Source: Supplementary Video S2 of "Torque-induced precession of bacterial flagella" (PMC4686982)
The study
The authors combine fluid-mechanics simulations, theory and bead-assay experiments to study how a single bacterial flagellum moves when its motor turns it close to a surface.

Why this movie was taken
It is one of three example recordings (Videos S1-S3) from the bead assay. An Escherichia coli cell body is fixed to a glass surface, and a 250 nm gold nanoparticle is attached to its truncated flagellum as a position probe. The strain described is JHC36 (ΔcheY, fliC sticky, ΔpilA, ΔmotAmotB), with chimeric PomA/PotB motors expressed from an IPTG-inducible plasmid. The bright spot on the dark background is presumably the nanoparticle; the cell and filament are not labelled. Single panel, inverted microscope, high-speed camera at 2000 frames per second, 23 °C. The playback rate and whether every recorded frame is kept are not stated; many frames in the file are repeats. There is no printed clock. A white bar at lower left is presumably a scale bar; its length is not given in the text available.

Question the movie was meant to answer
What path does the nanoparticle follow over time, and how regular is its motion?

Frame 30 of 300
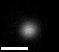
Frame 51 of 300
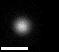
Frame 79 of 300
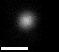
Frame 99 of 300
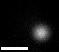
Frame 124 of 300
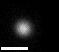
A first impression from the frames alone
The loop's long axis turns with the slow revolution and stays roughly tangent to it. The notes treat the orbit as opening and narrowing but do not follow its orientation. The loop's long axis is shallow at about frames 36-40, steeper at 44-51 and nearly upright at 130-138. At each of these times it lies roughly along the slow path of the loop's centre, so the short axis points along the direction in which the stub appears to lean. Projection of a near-circular orbit carried on a leaning, revolving stub would do this. A loop flattened in one fixed laboratory direction, or elongated by image distortion or a fixed tilt of the cell, would not. The pattern therefore supports true precession of the stub over a rocking orbit of fixed shape. The positions are estimated by eye from the sheets.

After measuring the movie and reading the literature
Fast loops turn and flatten as flagellum precesses
In one recorded cell the bead's fast loop turns with the flagellum's slow revolution, keeping its long side at right angles to the line from an inferred pivot, as a round loop on a leaning stub would look from above, and it looks thinnest when it is farthest from that pivot.

What cannot be tested comes first: the movies have no height measurement, so any three-dimensional account is inferred.

A gold bead on a truncated flagellum makes a fast loop while the loop travels slowly round. The first reader claimed that the loop's long axis turns with the slow revolution and stays tangent to it. In this one cell, 11 of 11 independent flattened loops lie within 20 degrees of the tangent about a fitted hinge, and tangency is 0.99 in each of 3 complete circuits. Including nearly round loops, whose direction is poorly defined, the count is 18 of 23. The long axis has no preferred direction in the image. Time-shifted series reach only 0.47, and simulated round or laboratory-fixed loops do not produce the pattern.

The interpretation needs a correction. The projected loop does not keep its shape: its long axis is constant to about 5%, but the short axis varies more than fourfold, from nearly a line on the left to nearly round on the right. A round loop on a straight, pivoting stub explains 89% of the shape variation with four numbers, against 60% for a tangent ellipse of constant shape and none for a fixed one. The hinge is offset from the slow path's centre. A leaning axis is therefore part of the pattern, not an excluded alternative. The fit holds in 12 of 15 analysis settings and weakens in three short-window settings.

Video S3 repeats it with less certainty. About its hinge, 16 of 16 flattened windows and 9 of 9 circuits are tangent, but the time-shift null reaches 0.89 against 0.94, the fit varies widely with settings, and about the slow path's own centre there is no relation. S1's spin is too small to test.

The paper contains the core: Fig. 2 shows simulated tangent, flattened loops, and Fig. S1 plots this cell's first circuit. It does not discuss loop shape in the experiments. The nearest independent work places a bead on a sphere about the hook and reads its polar angle from an ellipse; another explains elliptical orbits as projected circles.

What remains is modest. Loop distance and loop shape agree on a cone of about 48-51 degrees about an axis leaning 25-28, much wider than the 12-18 degrees the paper reports for its cells. Orientation and one-sided flattening are seen; the hinge, the angles and their cause are untested. One-sided contact or a bending hook could alter them, and nothing here extends beyond these two cells.

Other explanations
1. Ellipse fixed in the laboratory frame or image distortion: excluded for S2 (R2 0.00; simulated lab-fixed loops give lab concentration 1.0, data 0.02). <1%. For S3 less clean: simulated lab-fixed loops reach tangency 0.55 (data 0.94).
2. Fitting artefact: simulated round loops on the S2 path give ratio 0.93 (5th percentile 0.86) and tangency 0.04. <2% for S2.
3. Loop of constant projected shape on an upright cone: clearly worse in S2 (0.60 vs 0.89). In S3 the margin is small in independent windows (0.44 vs 0.50; CV 0.40 vs 0.46).
4. Contact with glass or cell squeezing the orbit on one side: would also flatten loops along an edge. Against: unchanged long axis, no radial skew, one hinge for flat and round sides. No direct test is possible; contact that holds the stub tilted without cutting the orbit is not excluded. About 8%.
5. True change of orbit shape through a bending hook: not separable without height. About 4%.

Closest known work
Nearest: PMC4686982 (source, opened): same cell, tangent flattened loops in simulation (Fig. 2), raw track in Fig. S1; no measurement of experimental loop orientation or shape.
PMC9133114 (opened at passages): bead moving on a hemisphere of fixed radius about the hook, trajectory tilted by the cell body, polar angle from an ellipse fit; bead cannot spin about the stub axis there; cites the source for smaller beads.
PMC5339722 (opened at passages): elliptical bead orbit as a projected circle on a tilted motor axis; one ellipse, no precession.
PMC6534597 (opened at passages): ellipsoidal archaellum bead orbits from oblique protrusion, checked with three-dimensional tracking; no spin-plus-revolution analysis in those passages.
Left as new: a measured, turn-by-turn orientation and flattening in 2 experimental cells, and a tilted-axis reading of the one-sided flattening.

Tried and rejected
The first S1 tracker failed (dark bead, printed clock); another S1 attempt and a cone fit crashed and were redone. Polar angle about the slow path's centre fails for S3. Brightness as a height gauge disagrees between movies. A curvature of -0.042 was predicted for flat loops and -0.018 found, r2 0.04; a planar circle seen edge-on should be straight, so my prediction was wrong, but this is a reading made after the result. Short windows with flexible drift lose the fit (R2 0.08-0.58 in S2); they have few points for their parameters, also judged afterwards.

